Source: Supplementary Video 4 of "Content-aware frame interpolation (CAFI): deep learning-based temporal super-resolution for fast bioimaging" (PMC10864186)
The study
The authors adapt two deep learning networks, DAIN and Zooming SlowMo (ZS), to predict the missing images between consecutive frames of microscopy time series, and test them on simulated and real data.

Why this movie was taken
It is a tracking test on real data. Live human SH-SY5Y cells carry the fluorescent lysosomal copper(I) probe FLCS1, imaged in 3D over time on a Leica SP5 confocal (63x oil objective); each frame is a maximum projection of a z-stack. Four panels: Ground Truth (full sequence, top left), Input (bottom left; apparently the sequence with every other frame removed), CAFI (DAIN) (top right) and CAFI (ZS) (bottom right). Pale spots are the lysosome signal; yellow lines are probably the TrackMate tracks (no colour key is given). A full view and a zoomed-in view are shown; scale bars 20 µm and 6 µm. The methods give 40 time points over 20 min; the printed clock has no unit and does not clearly match this.

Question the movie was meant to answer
How do lysosome tracks from the input and the interpolated sequences compare with those from the full sequence?

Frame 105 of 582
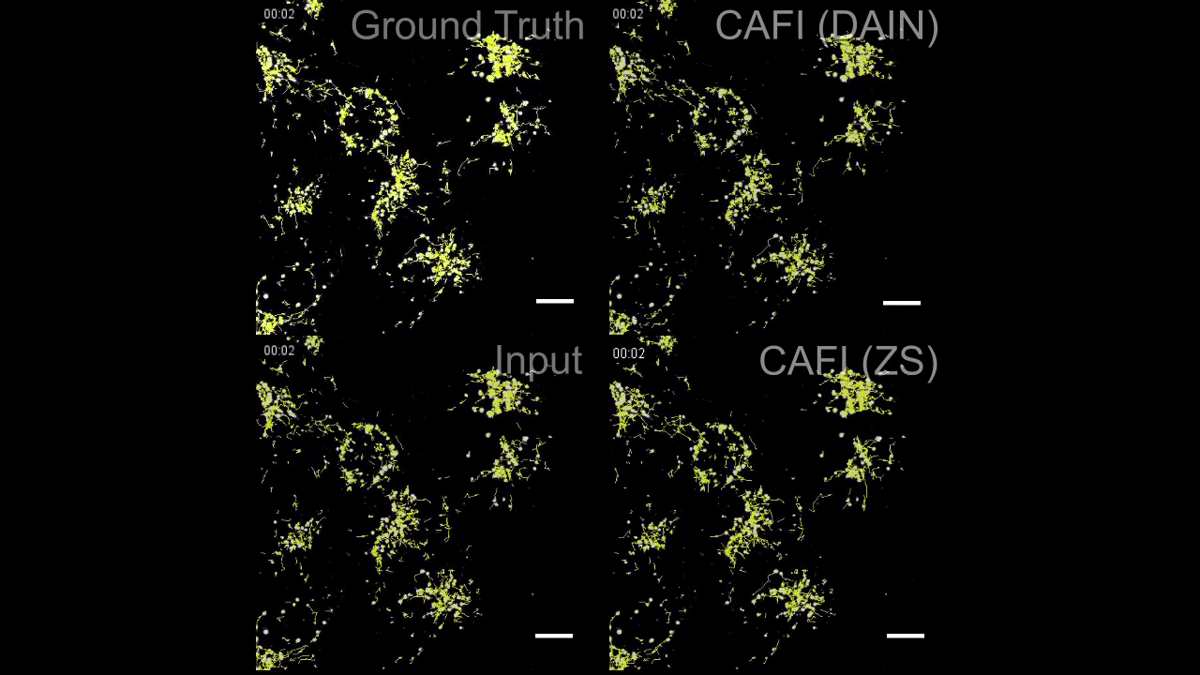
These human SH-SY5Y neuroblastoma cells are moving their lysosomes, the acidic organelles that degrade cargo and help store and recycle copper; FLCS1 lights them up as it binds copper(I), although its intensity alone cannot separate more copper from more accumulated probe [PMC8596571]. In cells generally, dynein pulls lysosomes along microtubules toward the cell centre and kinesins carry them outward, with pauses, tethering and random jostling between runs. The experiment asks whether these paths survive when half the time points are removed and then predicted by a network.

At this point most lysosomes sit in dense clusters, one per cell, probably near the microtubule-organising centre. In two cells they instead ring a dark, roughly round space, most likely the unlabelled nucleus. The clustered lysosomes carry short, tangled tracks, which suggests confined movement, although crowding and depth projection also invite mistaken links. Sparser lysosomes at the cell margins and between clusters leave some longer paths, as expected of occasional motor-driven runs, perhaps along cell processes whose outlines are not labelled.

All four panels share this organisation, but individual paths differ: beneath one right-hand cluster, ZS draws a long track not matched in Ground Truth, possibly a linking error. Long paths are already drawn at 00:02, after only a couple of time points, so the tracks probably show the whole course rather than past movement; one frame cannot give speed or direction.

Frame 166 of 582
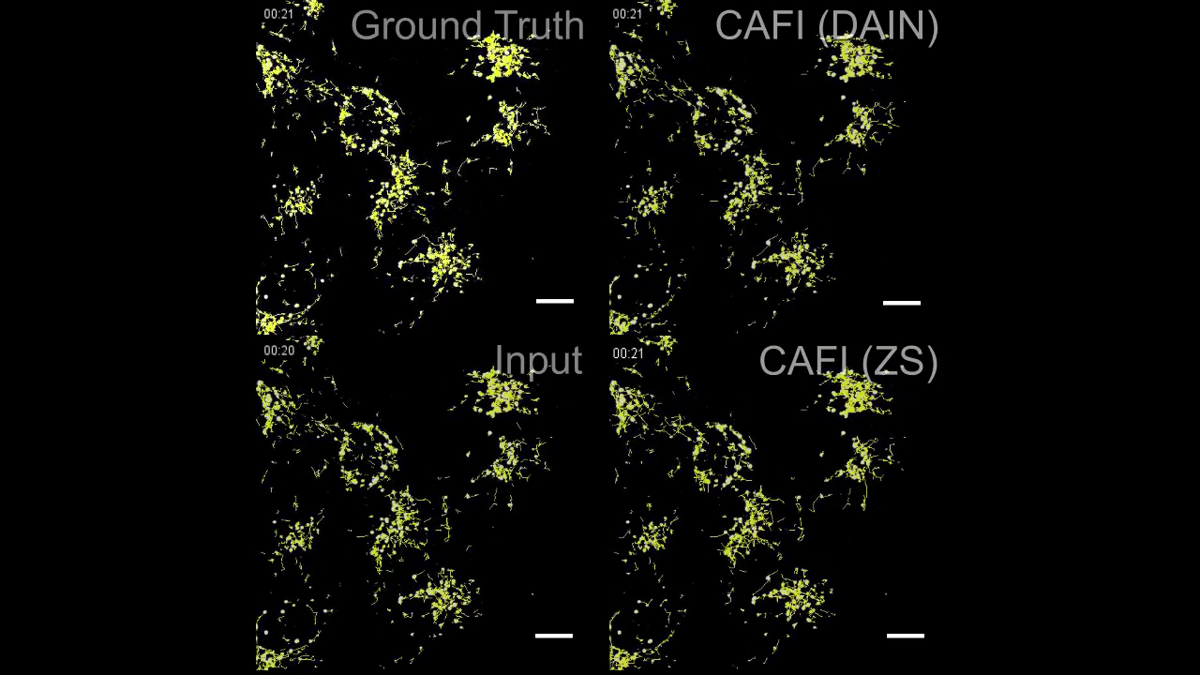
The cells keep their lysosome arrangement while individual organelles move within it. The clusters and the ring around the presumed nucleus hold their positions as the clock runs from 00:02 to about 00:21, so any inward and outward transport leaves the overall distribution unchanged.

At the edge of the lowest large cluster, a lysosome shifts by roughly 5 µm along a curved path, and all four panels show it. This is probably motor-driven transport along a microtubule, and it follows a path that was already drawn at 00:02.

A much faster move starts below the right-hand cluster. Two bright lysosomes sit there until 00:06, but at 00:07 Ground Truth shows one bright body alone in the open space roughly 12 µm away, and at 00:08 a stretched body farther along the same direction. This is probably one lysosome running away from the cluster, although a body rising from another depth is not excluded. Input has no 00:07 image, and neither network draws the body there. The long ZS track near this cluster is still unmatched in Ground Truth, but its persistence adds no independent evidence.

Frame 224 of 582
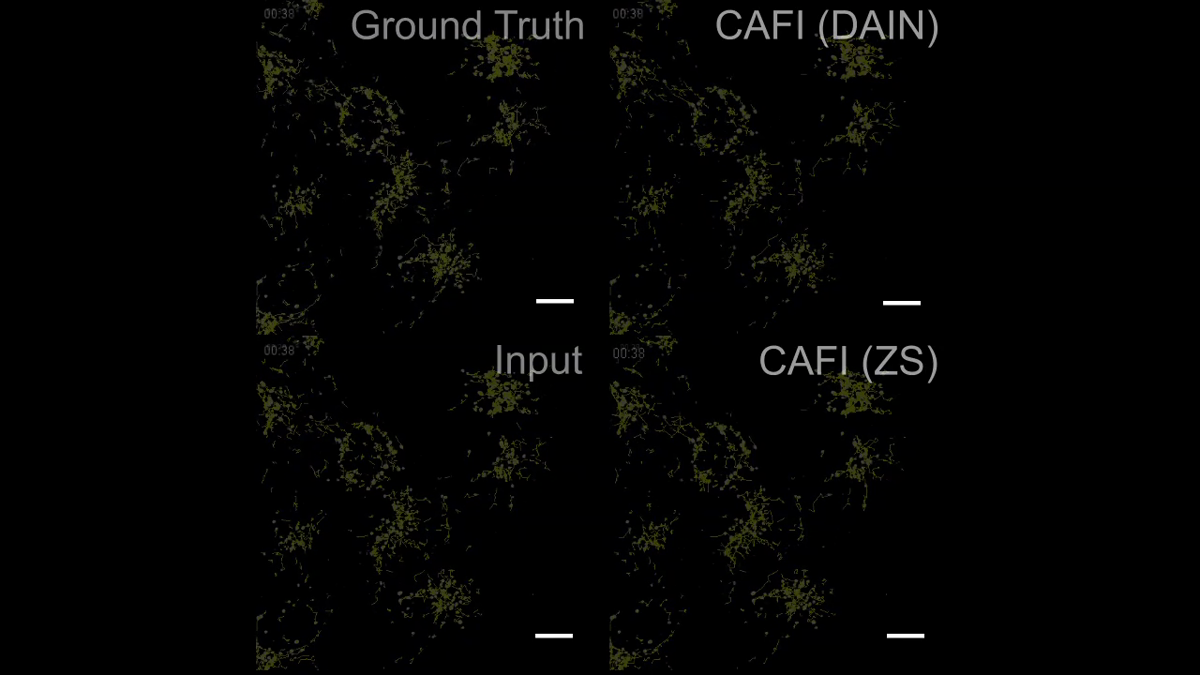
The cells hold their lysosomes in the same clusters and rings to the end of this sequence, with the clock reaching about 00:38. The even dimming in all panels, clock included, is a video fade, so it does not report copper loss or bleaching. A stable distribution with shifts of individual organelles fits confinement plus balanced motor transport, although neither motors nor microtubules are labelled.

The lysosome on the curved path at the lowest large cluster continues its trip. It waits partway until about 00:26, crosses the straight outer part of the path in several steps by 00:30, and from 00:31 stays beside the tip of a short row of lysosomes. Its last step takes it beyond the end of the drawn Ground Truth track. A pause, a directed run and a stop fit transport in bouts followed by tethering.

Near the right-hand cluster, ZS still joins the cluster to a lower track where Ground Truth leaves a gap. A stretched lysosome lies in that gap at 00:28, so real traffic does cross it; whether ZS linked the right organelles remains unknown.

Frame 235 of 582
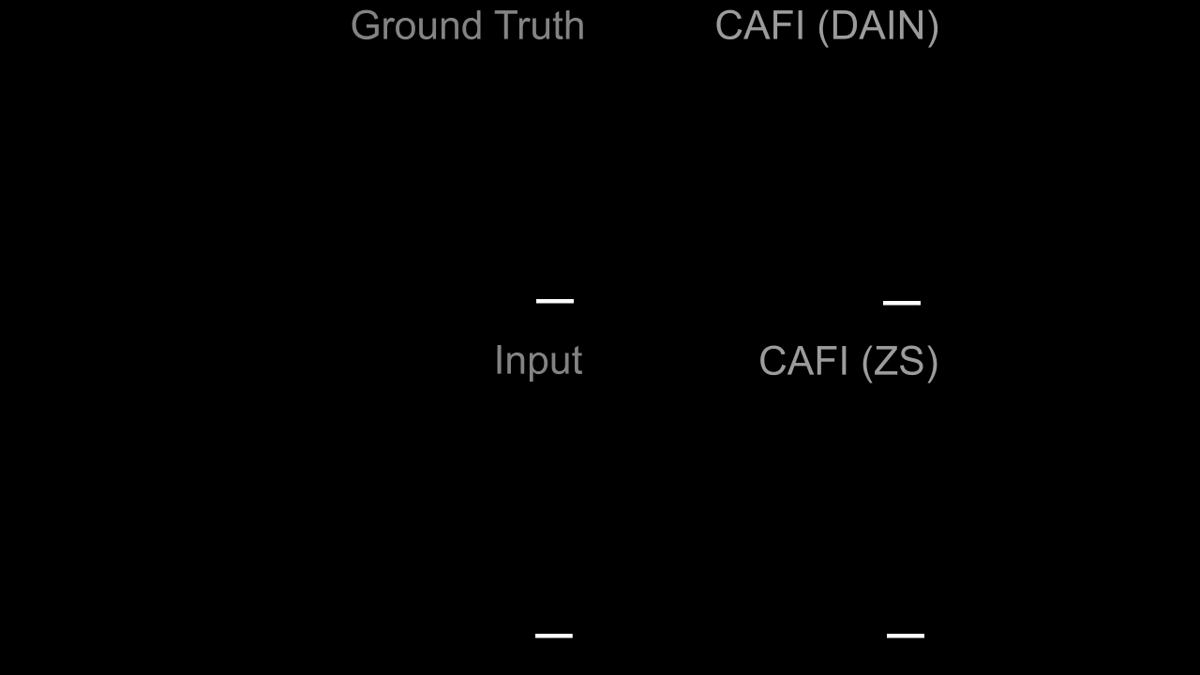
The cells and their lysosomes are not shown in this interval, so it adds nothing about their behaviour. The lysosomes, their tracks and the clock vanish together in all four panels, leaving only labels and scale bars. This completes the fade already noted, and it is an edit between sequences, not loss of lysosomal copper(I), organelle rupture or probe bleaching.

The last evidence on the living system is therefore still the state at 00:38, with lysosomes held in their clusters and rings while only individual organelles shifted. Whether the crowded tracks reflect truly confined lysosomes or mistaken links between neighbours remains open. A closer view, if it comes next, could help separate these by letting single lysosomes be followed against their own tracks.

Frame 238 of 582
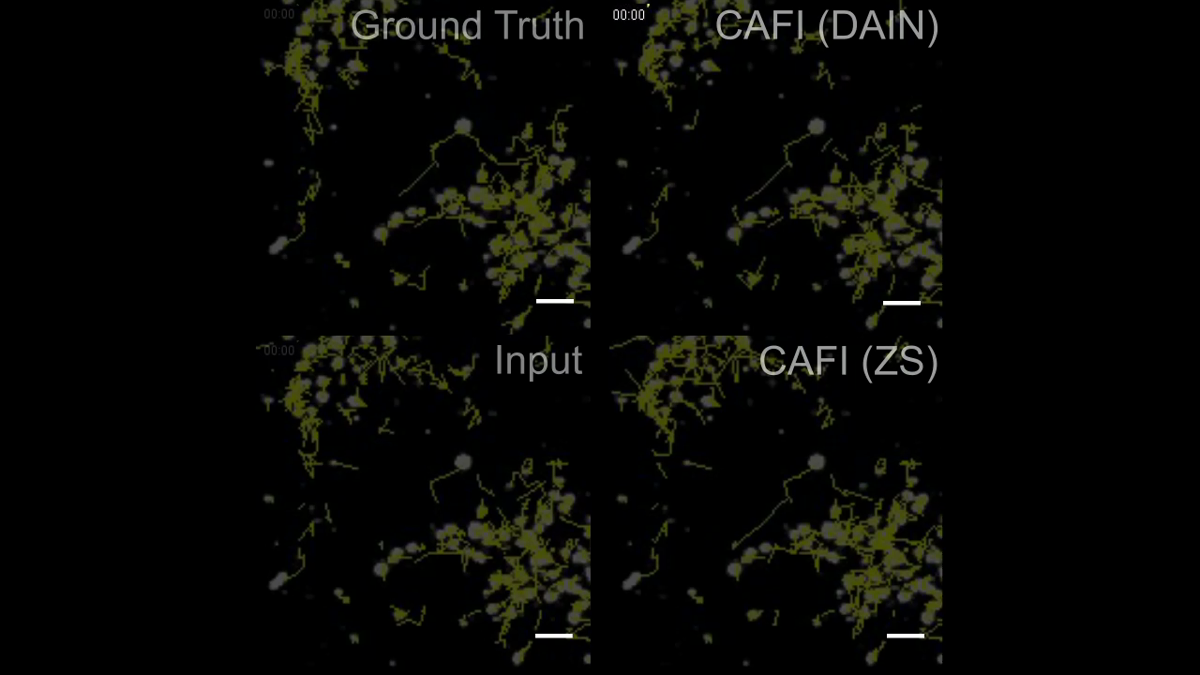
The cells' lysosomes can now be told apart one by one, since the closer view restarts at 00:00 on the lowest large cluster; their brightening is a video fade-in, so no copper(I) has changed and no movement is visible yet. Complete paths at time zero confirm that the tracks show the whole course in advance.

One large, isolated lysosome is the clearest test, and it is the one that travelled along the curved path in the full view. In Ground Truth two long paths meet at it: one leads about 14 µm away through nearly straight segments and bends, the other into the dense cluster. Straight stretches suggest motor-driven runs, with bends perhaps marking pauses or switches between microtubules. Two arms on one organelle could mean a return trip, or two lysosomes linked by mistake.

Input cuts the outward path short, whereas DAIN and ZS recover most of it, with ZS extending it to a neighbouring lysosome row. None fully reproduces the path into the cluster. Clustered lysosomes still overlap, so confinement there remains unproven.

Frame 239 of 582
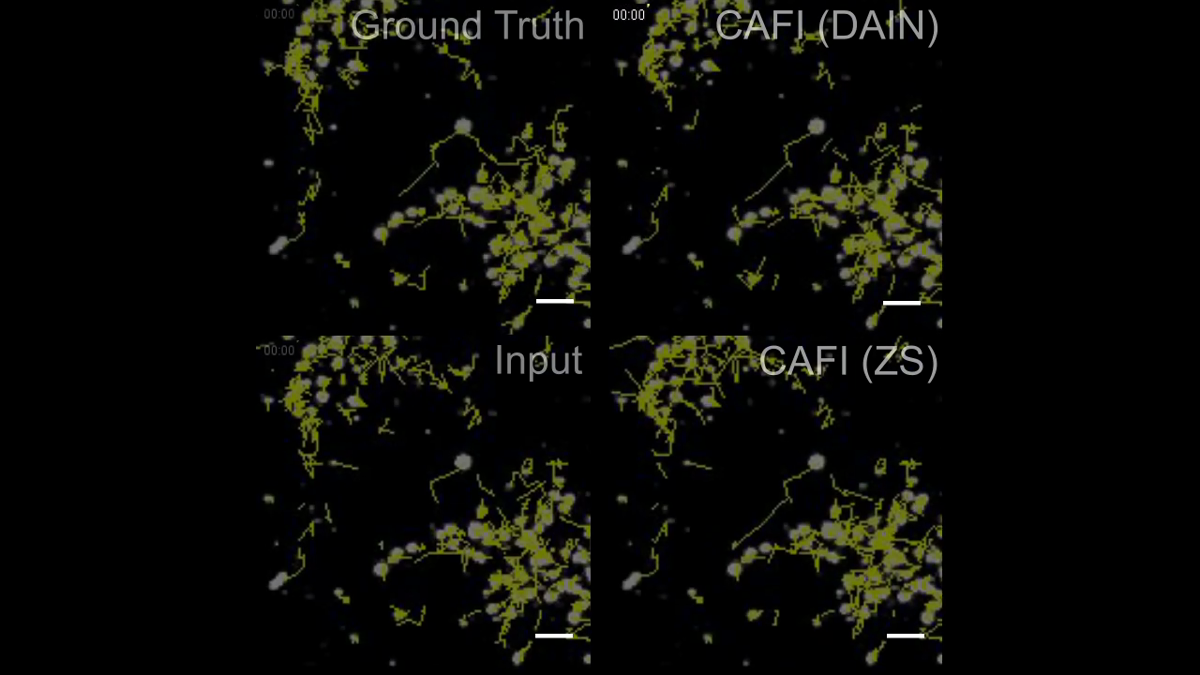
The lysosomes have not moved: the clock still reads 00:00, and organelles and tracks brighten together in all four panels as the fade-in continues, so FLCS1 reports no rise in lysosomal copper(I) here.

The clearer view does add a second test away from the crowded clusters. An elongated lysosomal body sits alone at the left, and the path leading from it is nearly the same in all four panels for its first 5 µm or so. It could be two lysosomes touching or fusing, or a single stretched one; a still view cannot decide. Its agreement across panels suggests that a lone organelle moving modest distances between time points can be linked correctly even from half the data, whereas the large round lysosome, whose paths differ between panels, probably makes longer jumps. Whether the lone body moves as drawn must wait for the clock to advance.

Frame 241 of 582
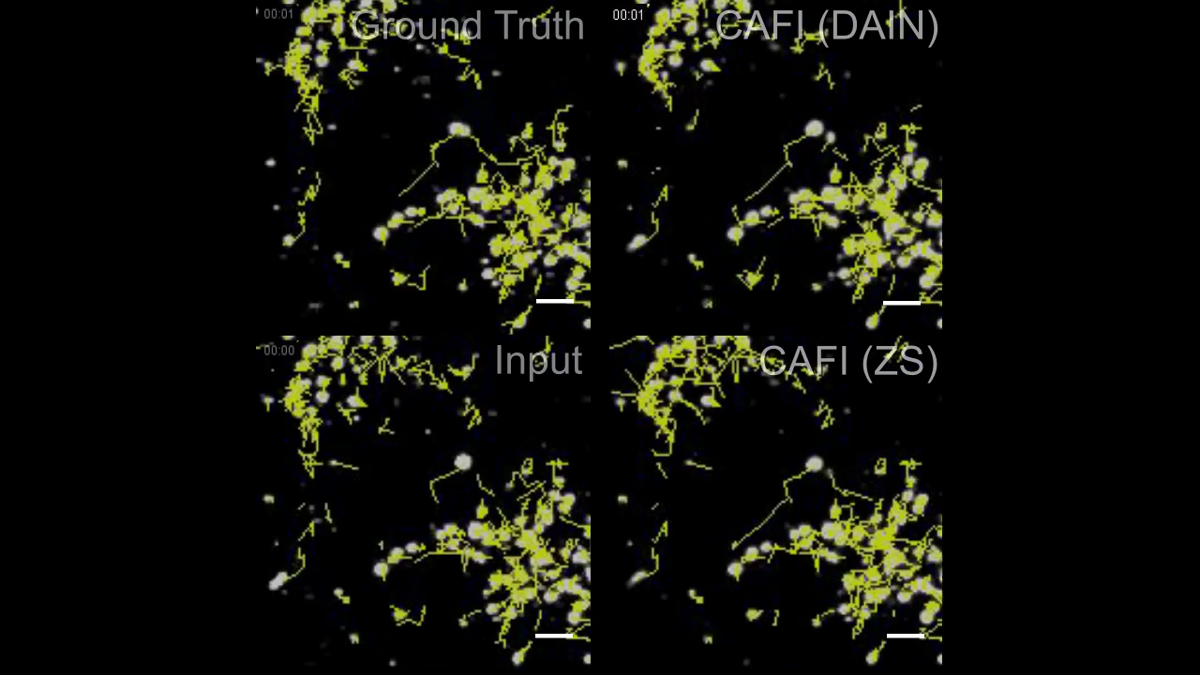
The lysosomes now start to move, and two isolated ones do so within one clock step, probably one time point of about 30 s (40 points in 20 min). In Ground Truth the elongated body at the left becomes a compact spot about 2 µm along its drawn path. Its average would be only about 0.06 µm/s, slow for a continuous motor run, so pauses are likely.

The large round lysosome becomes two touching lobes in Ground Truth, favouring two lysosomes that overlapped or are dividing over a return trip by one. A single organelle moving during the z-stack could also look doubled or elongated.

The Input lysosomes stay put because that time point is missing. DAIN and ZS advance the left body only about half as far and leave it elongated. Beside the large lysosome, DAIN draws a separate smaller body and ZS a fainter one, probably borrowed from the next real image. Most clustered lysosomes barely shift.

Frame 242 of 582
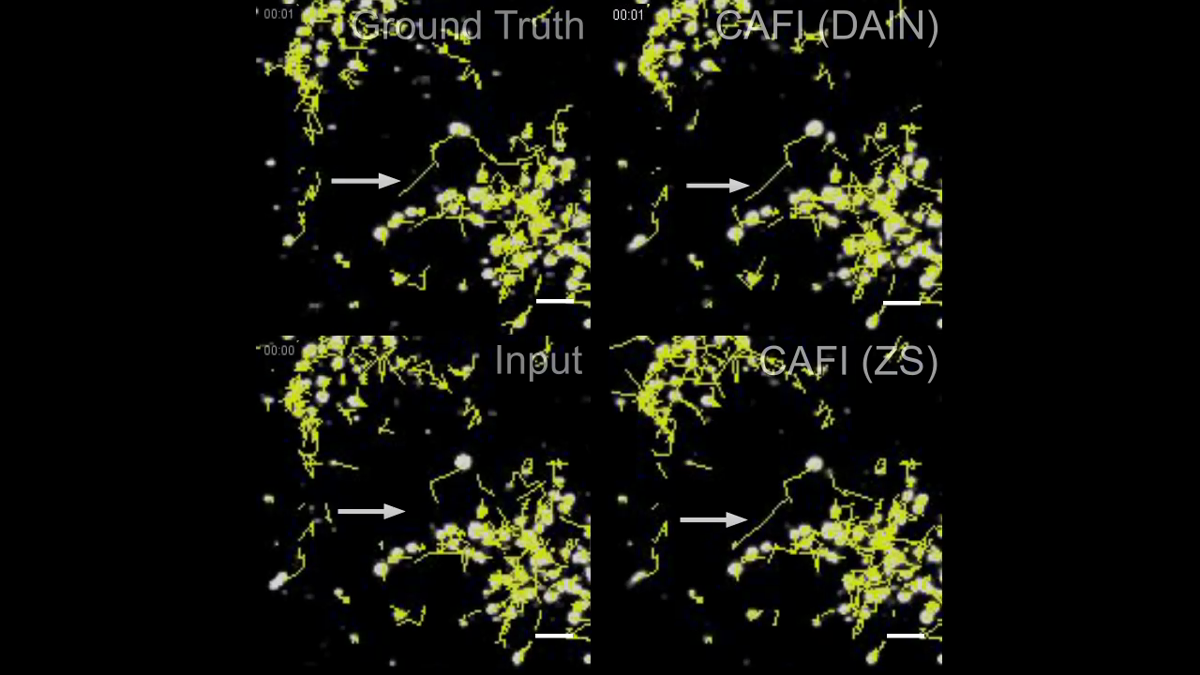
The lysosomes do not move in this interval: the clock still reads 00:01 in Ground Truth, and each organelle stays where it was. The only addition is an arrow in every panel, pointing to the far part of the path that leads outward from the large isolated lysosome.

No bright lysosome lies on that stretch yet. In Ground Truth it is straight for about 7–8 µm, which looks like a single jump, but in the full view the same lysosome crossed it in several consecutive steps late in the sequence. A straight line built from several steps in one direction fits motor-driven transport along one microtubule better than random jostling.

Input has nothing at the arrow, probably because with twice the interval the lysosome travels beyond the linking range. DAIN and ZS restore the stretch and carry it further than Ground Truth, DAIN slightly and ZS by several micrometres. Whether they overshoot or the Ground Truth track stops early must be judged when the lysosome crosses again.

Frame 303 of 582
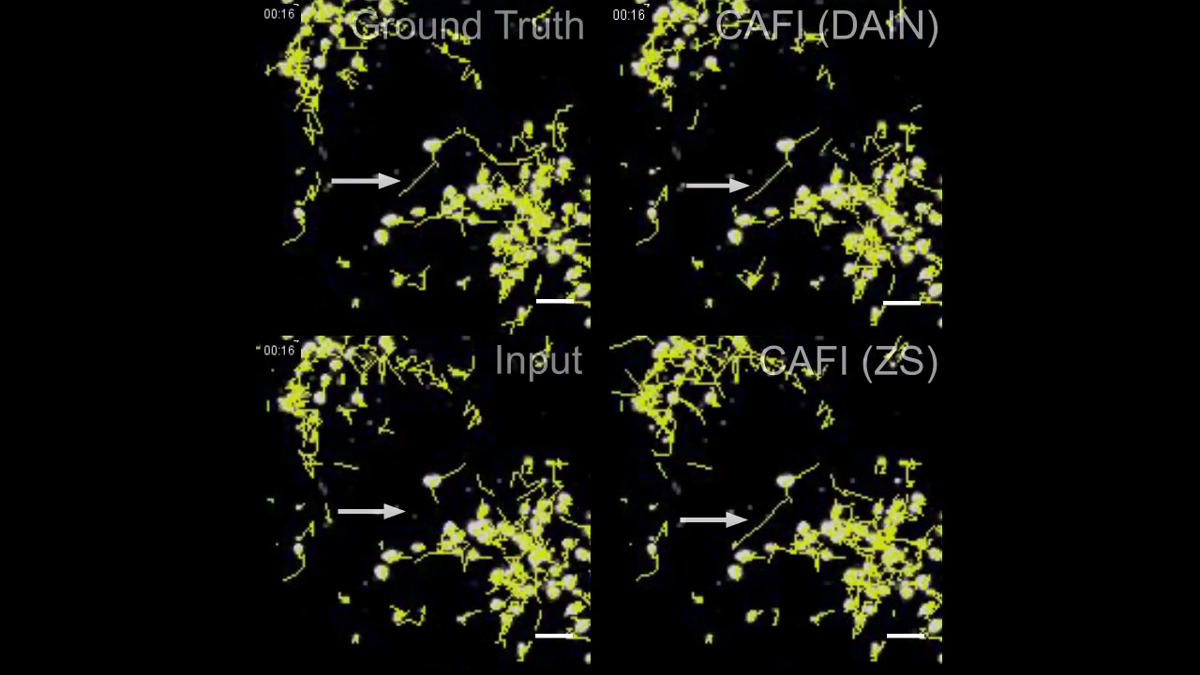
The two touching lobes part as separate lysosomes, the smaller heading toward the dense cluster and the larger outward, so a round trip by one organelle can be ruled out. They probably separated by fission or by sliding apart after overlapping. Opposite directions suggest different motors or microtubules, though neither is labelled.

The larger lysosome advances about 5 µm by 00:16 in bouts, moving, nearly stopping from about 00:06 to 00:10, then moving again. This stop-and-go fits brief motor runs between pauses or tethering. The smaller one is midway to the cluster by 00:08, lingers there to 00:11, then is gone from that spot at 00:12; it may have entered the crowd or left the imaged volume. The left lysosome follows its path early, then largely stops.

The two arms in Ground Truth are thus real, and Input draws them apart, missing the split. The larger lysosome has reached the bend, but the arrowed stretch is still uncrossed.

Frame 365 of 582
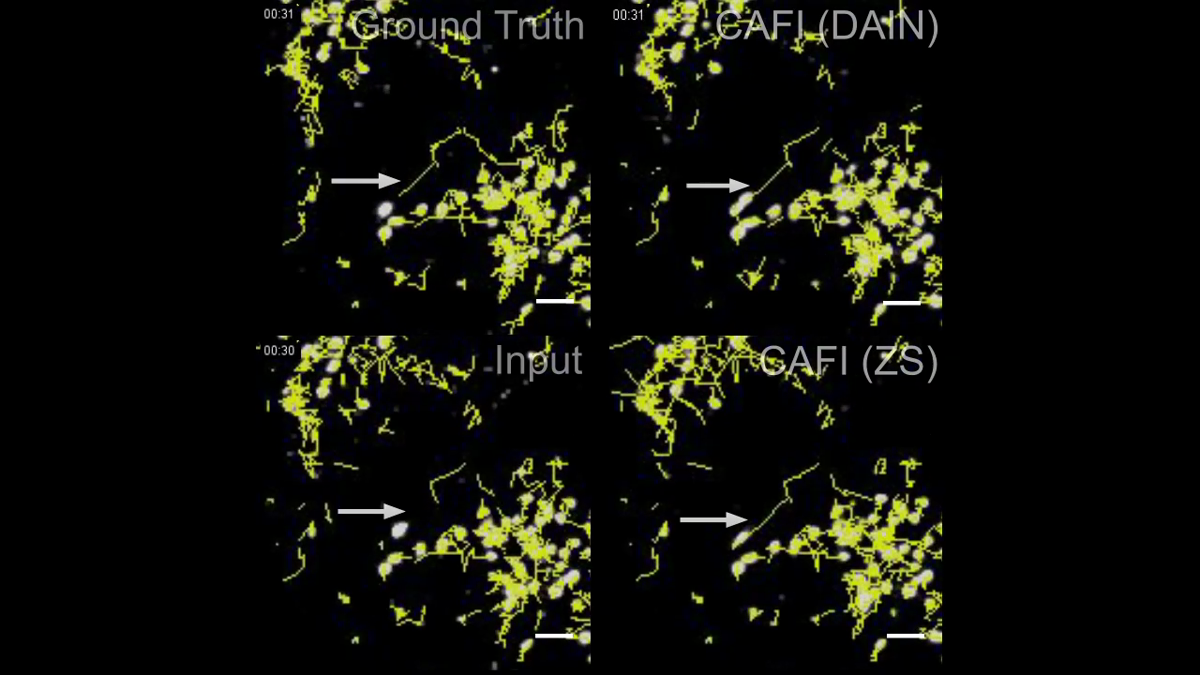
The larger lysosome makes its outward run. It stays near the first corner until 00:21, rounds the bend at 00:22–00:23 and waits there until 00:26. It then crosses the arrowed stretch, with real images catching it partway at 00:28, at the end of the drawn Ground Truth path at 00:30, and about 3 µm beyond by 00:31. This direct run after a pause fits motor transport along one microtubule, probably kinesin-driven if outward here means away from the cell centre.

At about 30 s per time point, 11 µm in five steps gives an average near 0.07 µm/s. The single steps range from about 1 to 3 µm, so short stops probably continue within the run.

Input loses the lysosome where it shifts roughly 4 µm between real images, probably beyond the linking range. The ZS path reaches near its true 00:31 position, so that extension is supported, although both networks stretch the organelle itself. The lone left lysosome also resumes moving, shifting nearly 4 µm.

